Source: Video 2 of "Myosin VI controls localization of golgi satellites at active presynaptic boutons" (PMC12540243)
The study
The authors use live imaging of cultured rat hippocampal neurons to examine where Golgi satellites (small, simplified Golgi-related organelles) are found in axons and dendrites, and how they behave there.

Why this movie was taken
It is part of the basic comparison of dendrites and axons, in untreated dissociated primary neurons (DIV 16-17). The caption says this file shows dendrites; a figure legend gives the opposite numbering for the dendrite and axon videos, but the spiny look of the processes fits the caption. Green is St3gal5-GFP, a tagged sialyltransferase that marks Golgi satellites and other Golgi-related compartments. Red is actin-RFP, which outlines the neuron and is enriched in dendritic spines and presynaptic boutons. Single panel, confocal time-lapse. The caption states 4 frames per second for 2 min, though the file has only about 240 distinct frames; the printed clock (min:s) runs from 00:00 to 01:59. Scale bar 10 µm.

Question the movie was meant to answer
How do the Golgi satellites in dendrites behave over two minutes?

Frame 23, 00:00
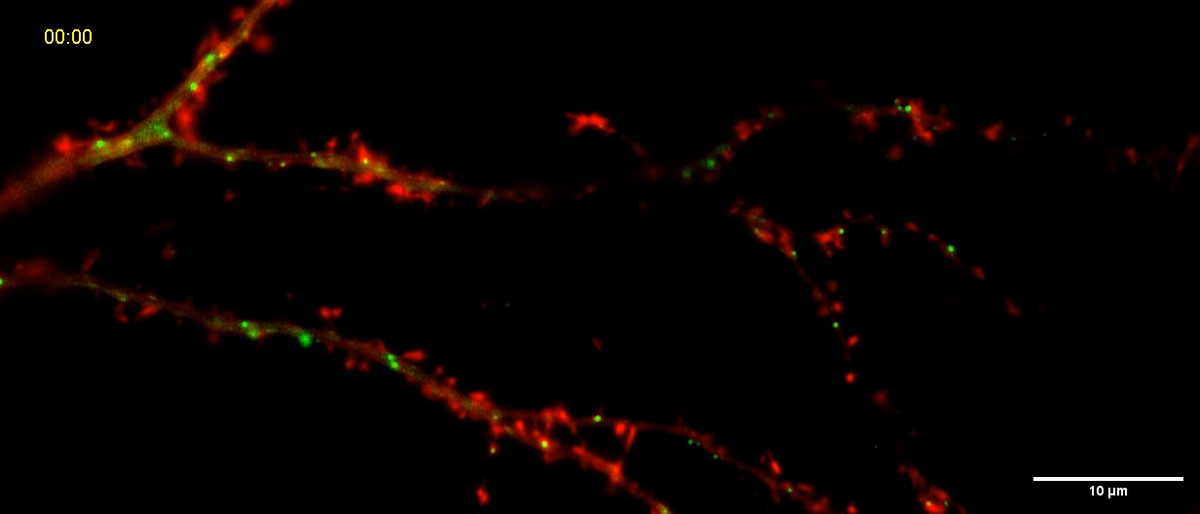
These dendrites carry secretory machinery far from the soma. In neurons the main Golgi stack sits near the nucleus, but studies of other dendrites describe ER, exit sites and small Golgi-related organelles along the shaft, where local cargo could be glycosylated before reaching nearby membrane. St3gal5 is a sialyltransferase that adds sialic acid to a glycolipid, so St3gal5-GFP marks membranes carrying this enzyme, including Golgi satellites and probably some transport carriers. Dendritic microtubules are of mixed polarity, so kinesin and dynein can pull such organelles either way, while tethering or a lack of engaged motors would hold them in place. The two-minute recording asks which of these behaviours dominates.

At the start, the dendrites look mature: actin-RFP fills many spines projecting from the shafts. St3gal5-GFP is concentrated in discrete puncta scattered along the shafts, some paired and one notably large at the edge of the lower dendrite, and smaller puncta reach the thin distal branches. A fainter haze fills the thick upper dendrite and its branch point, probably enzyme in the ER. Most puncta lie in the shaft, a few beside or at the base of spines. One frame cannot tell parked satellites from moving carriers.

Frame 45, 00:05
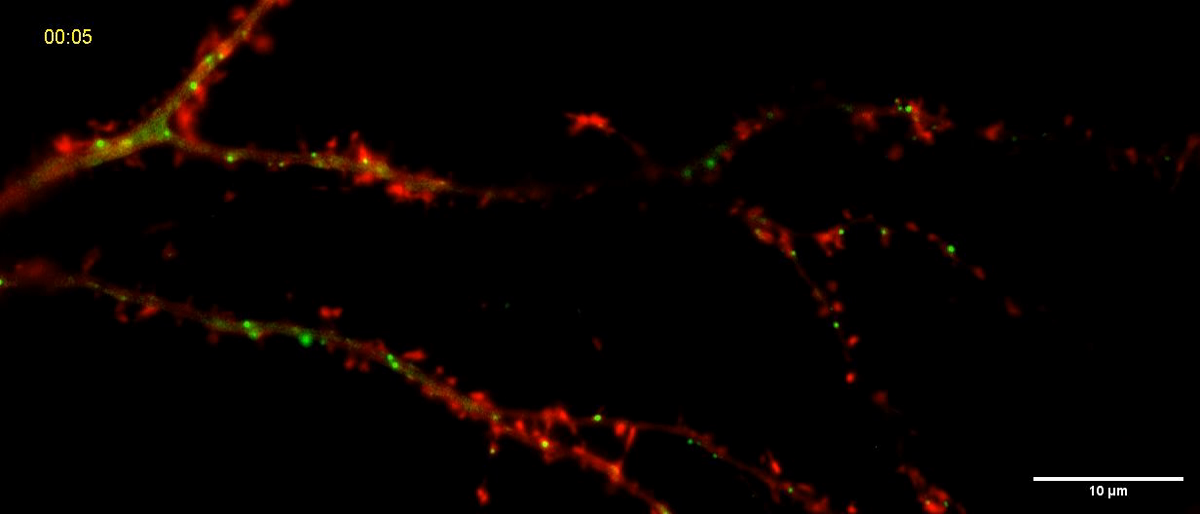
The Golgi satellites are holding their positions. Every prominent St3gal5-GFP punctum, including the pairs and the large one on the lower dendrite, keeps its place for these five seconds, as do the smaller puncta in the distal branches. A carrier pulled steadily by kinesin or dynein at a typical 0.5–1 µm/s would have covered about 2.5–5 µm, roughly a quarter to half of the scale bar, so none of the bright satellites is making a sustained run.

They are probably tethered or lack productively engaged motors; opposing motors in balance could look the same. Five seconds cannot separate lasting anchorage from a pause between runs. Something fainter does move: a weak enzyme-bearing streak slips along the lower shaft to the outer pair by about 00:04. The actin-RFP picture is identical from frame to frame, apparently one still image, so it maps the spines but cannot show whether they are stable. Confinement is better supported by the enzyme itself, because the satellites share no common drift.

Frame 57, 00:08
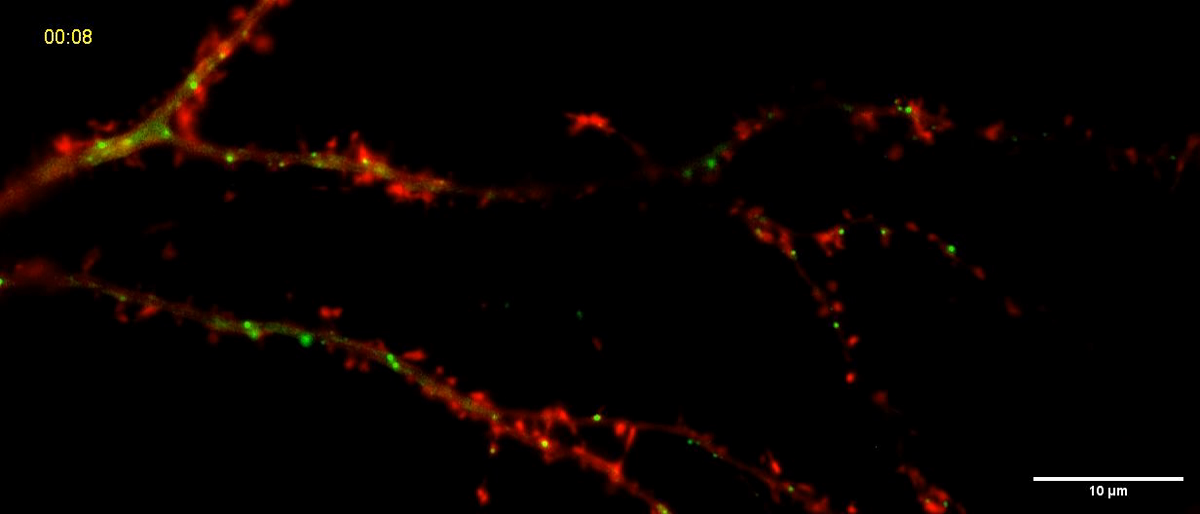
Most Golgi satellites remain parked, but enzyme-bearing membranes around them move. The paired satellites and the large one on the lower dendrite stay in place for another three seconds, which supports anchorage a little more.

In the thick ascending branch of the upper dendrite, one St3gal5-GFP body leaves its place at about 00:06 and slides roughly 1.5 µm toward the branch point in 2–3 s, stopping against a stationary satellite. It is compact at first and becomes longer and more diffuse as it goes, as a stretched tubule or small carrier would under motor pull. Its path is continuous, so a focus change is unlikely. On the lower dendrite a fainter body separates from the outer pair and creeps away from it along the shaft.

Between the two dendrites, a faint punctum already present at 00:04 brightens at about 00:07 without travelling. It lies outside any visible shaft, possibly in a thin process too poor in actin-RFP to see, such as an axon; local gathering of enzyme or focus could brighten it.

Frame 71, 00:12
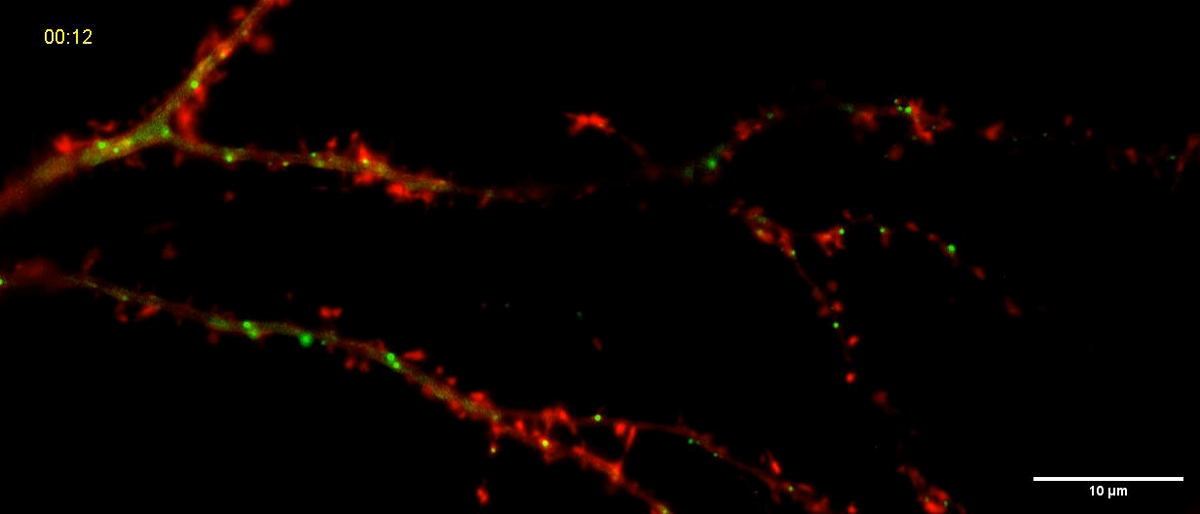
Dendritic transport is active even though most satellites are parked: a St3gal5-GFP carrier now travels past a stationary satellite in the thick trunk of the upper dendrite. The smaller punctum emerges from the diffuse enzyme on the wider side of that satellite, draws alongside it at about 00:11, and within half a second lies nearly 1 µm beyond it, toward the branch point. It then barely advances up to 00:12. Fast directed movement followed by a stop fits a microtubule motor run and pause better than diffusion. If the soma lies at the wider end, the run is outward; with mixed microtubule polarity, direction cannot identify the motor.

The satellite it passes does not shift, so the two organelles in the same shaft are under different control, probably through tethering or motor recruitment. The large satellite and paired puncta on the lower dendrite also stay beside the same spines, and the faint off-shaft punctum remains in place, only dimmer.

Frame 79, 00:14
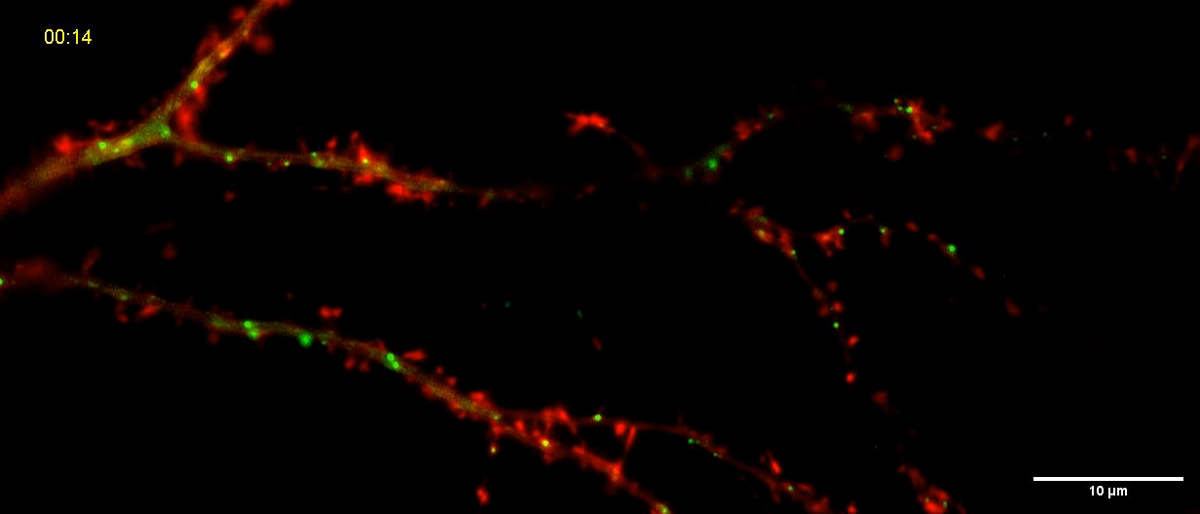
The bright Golgi satellites stay parked for another two seconds, while smaller enzyme-bearing bodies pause or creep. The paired St3gal5-GFP puncta and the large satellite on the lower dendrite keep their spacing and their places. So do the small puncta in the thinner branch of the upper dendrite, just beyond the branch point. That even these small organelles hold still suggests that size alone does not decide which ones move; attachment to the cytoskeleton or ER, or a lack of active motors, is more likely.

In the thick trunk, the carrier that recently passed a stationary satellite can be seen waiting about 1 µm beyond it, so its run ended in a true pause. In the ascending branch, the body that had slid in against the parked satellite is now edging back outward, and on the lower dendrite a faint body keeps creeping away from the outer pair, by about 1 µm. Fast runs are brief so far, but slow movement of small membranes continues beside immobile satellites.

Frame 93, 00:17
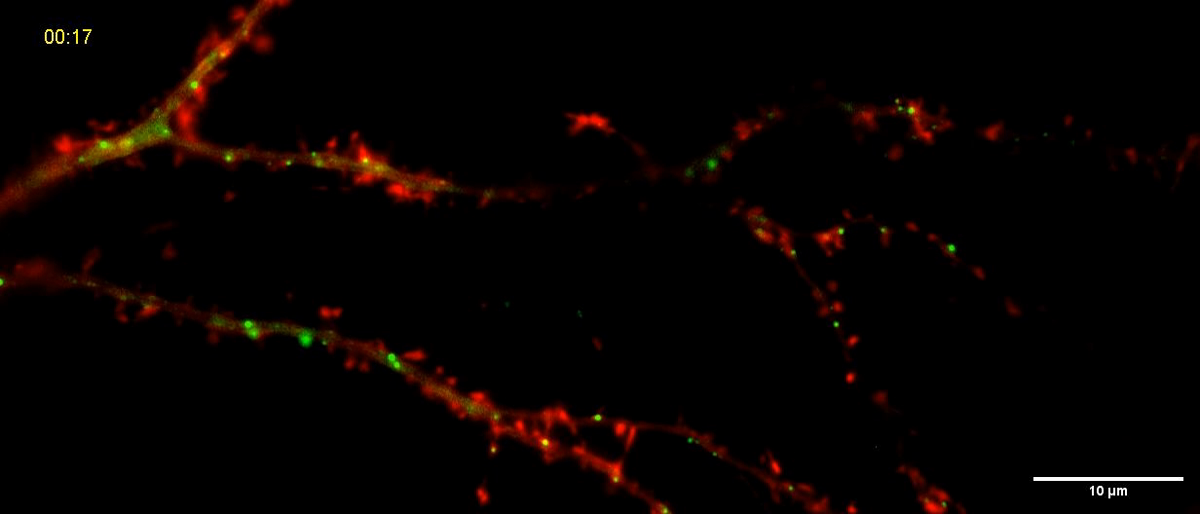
The carrier paused in the upper trunk now turns back, so its transport is bidirectional. At about 00:15 the St3gal5-GFP punctum slips past the same stationary satellite it had overtaken and travels inward, toward the wider end of the trunk, covering about 2.5 µm by 00:17. Opposing motors on one organelle, or a switch between oppositely oriented microtubules, could reverse it. In the ascending branch, the diffuse body that had slid inward has drifted back outward to a small stationary punctum near its starting place.

The bright satellites do not respond to this traffic. On the lower dendrite, the two members of each pair keep their submicron spacing without merging or separating, and the small punctum beside the large satellite stays with it. Independent organelles drifting freely would be expected to change spacing gradually, so their fixed arrangement over 17 s points to confinement, probably by attachment to a shared piece of ER or cytoskeleton, or by crowding in the shaft. The pairs could also be two parts of one organelle, which these frames cannot resolve.

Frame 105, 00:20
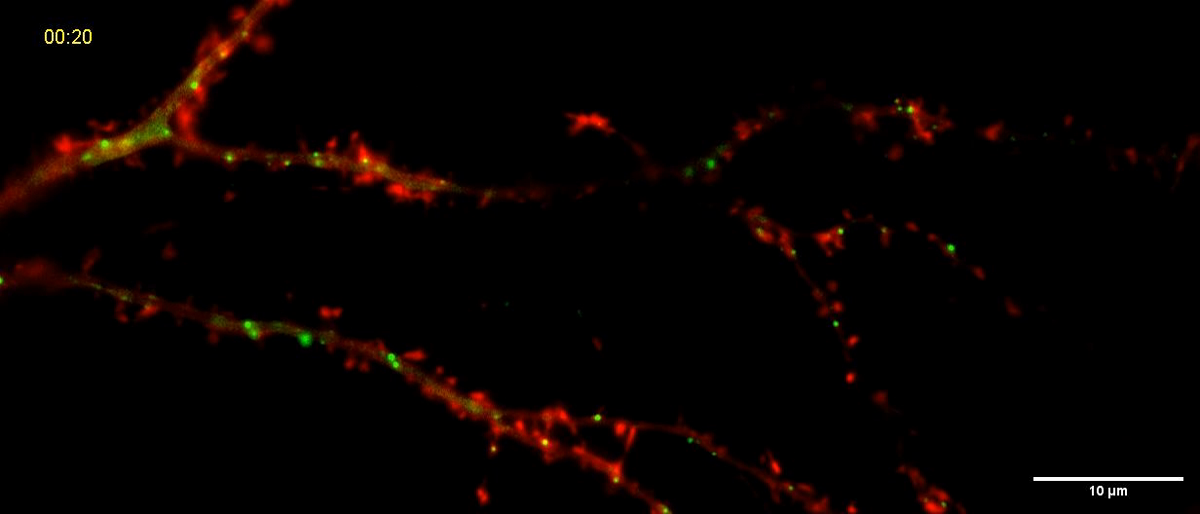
The small trunk carrier pauses and then reverses again. After its inward run the St3gal5-GFP punctum rests on the wide side of the stationary satellite until about 00:19, then moves some 0.8 µm back toward the satellite by 00:20. Its track is continuous from the earlier run, so this is one organelle changing direction, and not one spot fading as another brightens. Competing motors, or short engagements with microtubules of mixed polarity, would give such a stop-and-turn path.

In the ascending branch, the diffuse body slides inward once more, about 1.5 µm, toward the parked satellite. Repeated shuttling over the same stretch suggests that it is confined between these two places or held by a flexible tubule.

In the narrow proximal part of the lower dendrite, weak puncta give way to short streaks along the shaft, either tubular carriers or stretches of enzyme-bearing ER.

The lower pairs keep their spacing, so mobility remains a property of the fainter, smaller membranes and not of the bright satellites.

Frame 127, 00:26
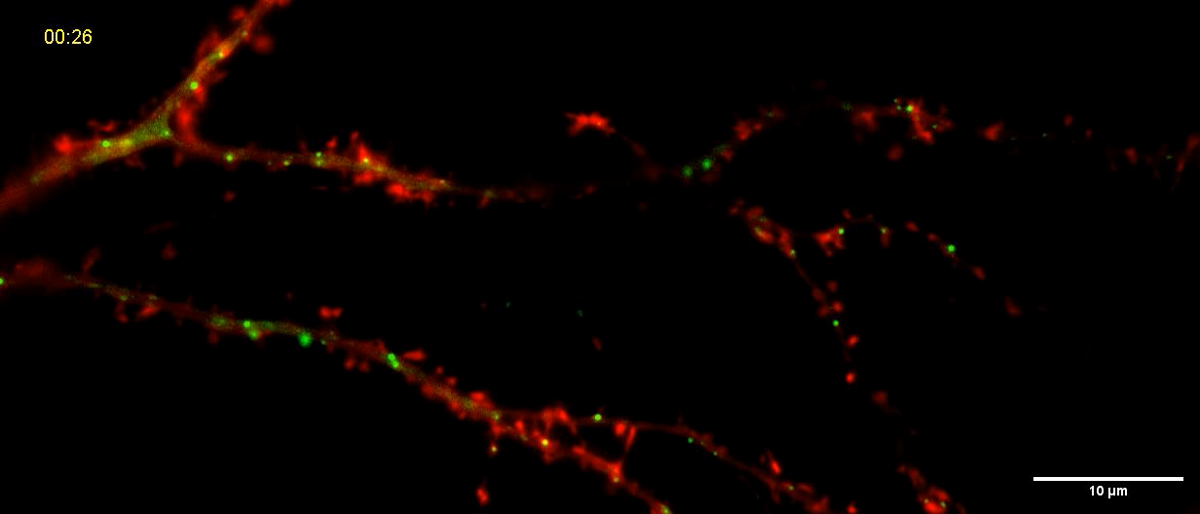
The small trunk carrier makes its longest run so far, while the bright satellites extend their confinement to 26 s. From about 00:20 the faint St3gal5-GFP punctum turns inward again and covers nearly 4 µm toward the wide end of the trunk by 00:24, at about 1 µm/s, then pauses. Such speed and persistence fit a microtubule motor run, probably toward the soma if it lies at the wider end.

In the ascending branch, the diffuse shuttling body moves outward again and joins a small stationary punctum at about 00:25–00:26. That punctum brightens as the body arrives, so the gain probably comes from overlap or docking; fusion cannot be told apart.

The satellites flanking the upper branch point, the one in its thinner branch and the pairs on the lower dendrite all keep their places. Such lasting retention is more than a brief motor pause, although it does not identify the tether. The faint streaks in the narrow proximal part of the lower dendrite may be passing carriers or enzyme-bearing tubules.

Farther out, where actin-RFP is faint, one larger punctum creeps by only about 0.3 µm.

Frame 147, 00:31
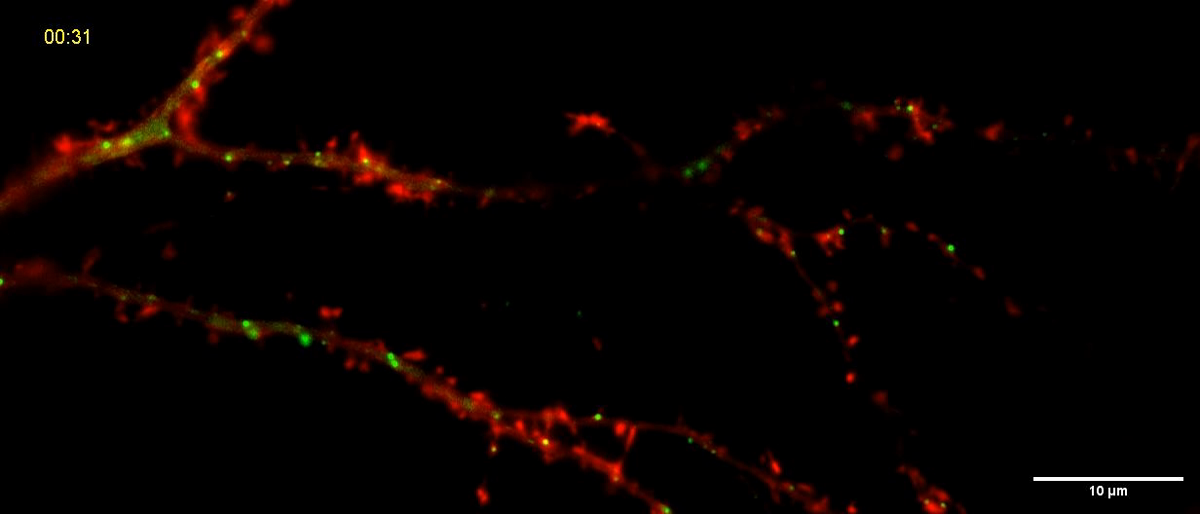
The bright Golgi satellites stay confined for another five seconds, while small carriers leave, arrive and settle around them. The trunk carrier ends its pause and moves on toward the wide end, reaching the limit of view at about 00:29. In the ascending branch, the body that joined the small outer punctum stays there, and the punctum remains brighter than before.

Just below the thinner branch of the upper dendrite, a small St3gal5-GFP punctum settles at an isolated actin-rich spot at about 00:29–00:30. A fainter spot lies about half a micron away, on the side facing the shaft, for a second or two beforehand, so a short approach is likely, though no path from the shaft can be followed. The actin-rich spot may be a spine head or a bouton of an actin-poor axon.

In the upper trunk, enzyme between the stationary satellite and the branch point brightens almost in place, as expected if membrane gathers locally or comes into focus. Farther out, one of the two larger neighbouring puncta dims and edges about 0.3 µm closer to the other. They remain separate, so this is still slow creep, with no fusion or sustained run.

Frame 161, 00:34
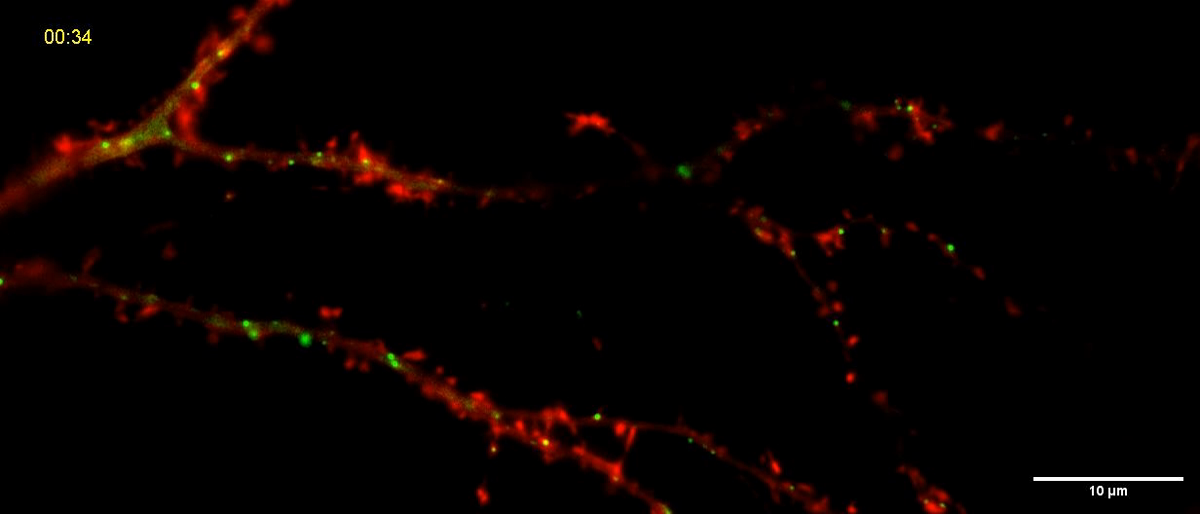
Two enzyme-bearing compartments in the actin-poor distal stretch, the neighbours followed earlier, now meet, and one moves across the other. At 00:31 they are separate St3gal5-GFP puncta about 1 µm apart. The farther one edges closer, covers most of the gap between 00:32 and 00:33, and by 00:34 its centre lies on the opposite side of its neighbour, toward the thicker part of the dendrite if the shaft is continuous. The neighbour hardly shifts.

A short motor run past a held compartment explains this best, although shortening of an unseen tubule linking the two could start it. They look like one compact body for about half a second, but two lobes then reappear less than half a micron apart. Close docking or crossing therefore fits better than complete fusion; brief exchange of enzyme remains possible at this resolution.

In the lower dendrite, a faint carrier runs inward from the diffuse enzyme beside the first pair, about 4 µm by 00:34 at a little over 1 µm/s. The bright satellites there keep their spacing and places.

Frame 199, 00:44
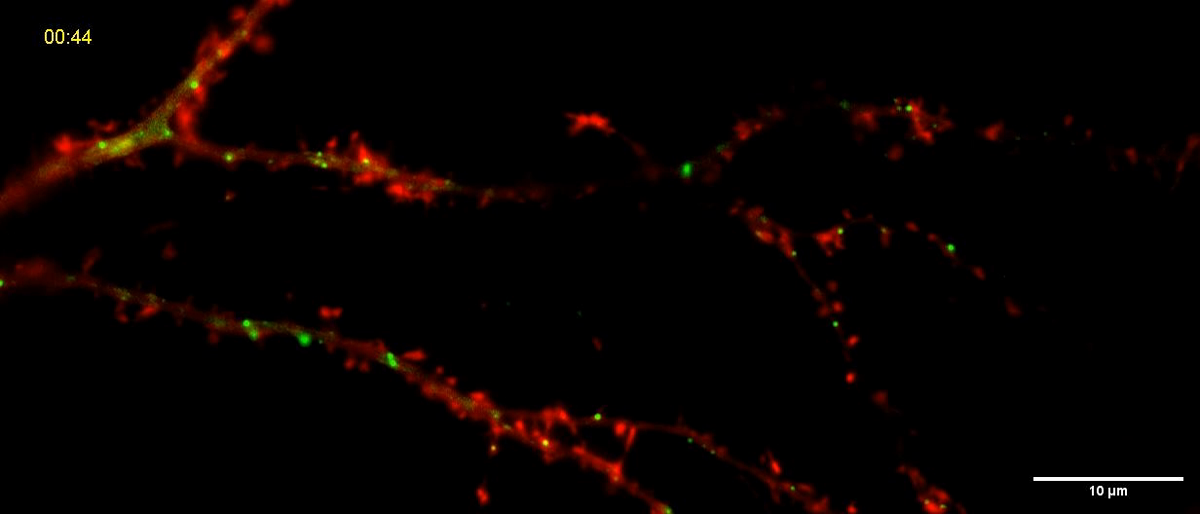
A small Golgi satellite or carrier in the thinner branch of the upper dendrite now moves, showing that parking in this shaft is not universal. The St3gal5-GFP punctum creeps outward from 00:34, covers most of the distance between 00:36 and 00:41, then slows inside a cluster of enzyme-bearing spots beside the spine-rich stretch. It travels about 2.2 µm in 10 s, peaking near 0.3–0.4 µm/s. Steady one-way progress suggests motor transport, perhaps slowed by brief pauses or opposing motors, since diffusion would be expected to reverse direction.

By 00:41 it lies beside a spot that stays put, then edges slightly past it. The two remain distinguishable, so there is no sign of fusion, and the slowing may reflect local capture or crowding. In other dendrites, lysosomes frequently stall at actin patches near spines (PMC6669925), a possible parallel.

The nearer satellite in the same branch and the lower pairs do not move. The two distal compartments stay in contact for 10 s, but as an elongated, two-lobed body whose long axis turns, so they look docked side by side and not merged.

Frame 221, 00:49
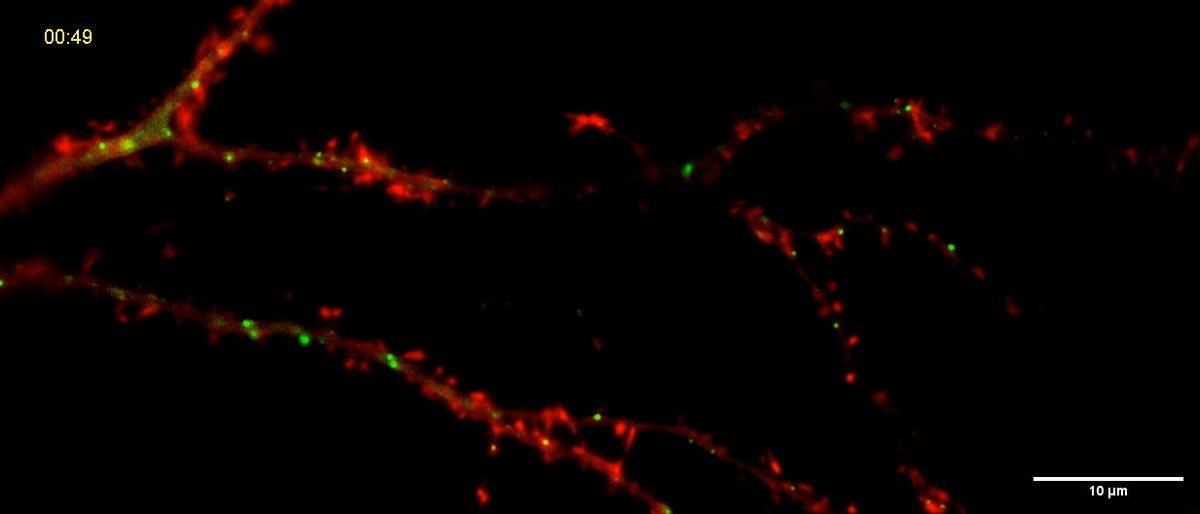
The small carrier that had crept into the cluster of the thinner upper branch now leaves it, so its slowing there was a pause and not lasting capture. The St3gal5-GFP punctum moves slowly until about 00:46, then jumps about 1.1 µm farther out by 00:47, beside the actin-rich spines, and stays near there to 00:49. Its track is continuous, so this is the recent arrival continuing outward; the spots it passed remain behind. A burst near 1 µm/s followed by another stop fits a motor run, with the cluster only a brief obstacle or holding place.

In the upper trunk, an elongated body of enzyme beside the stationary satellite probably shifts about 1 µm toward the branch point by 00:48, dimming as it stretches, and then draws back, as a tubule pulled at one end might. The diffuse enzyme around it leaves local rearrangement possible.

The distal compartments stay in contact as a two-lobed body. The paired satellites on the lower dendrite keep their positions, so parking and stop-and-go movement continue side by side.

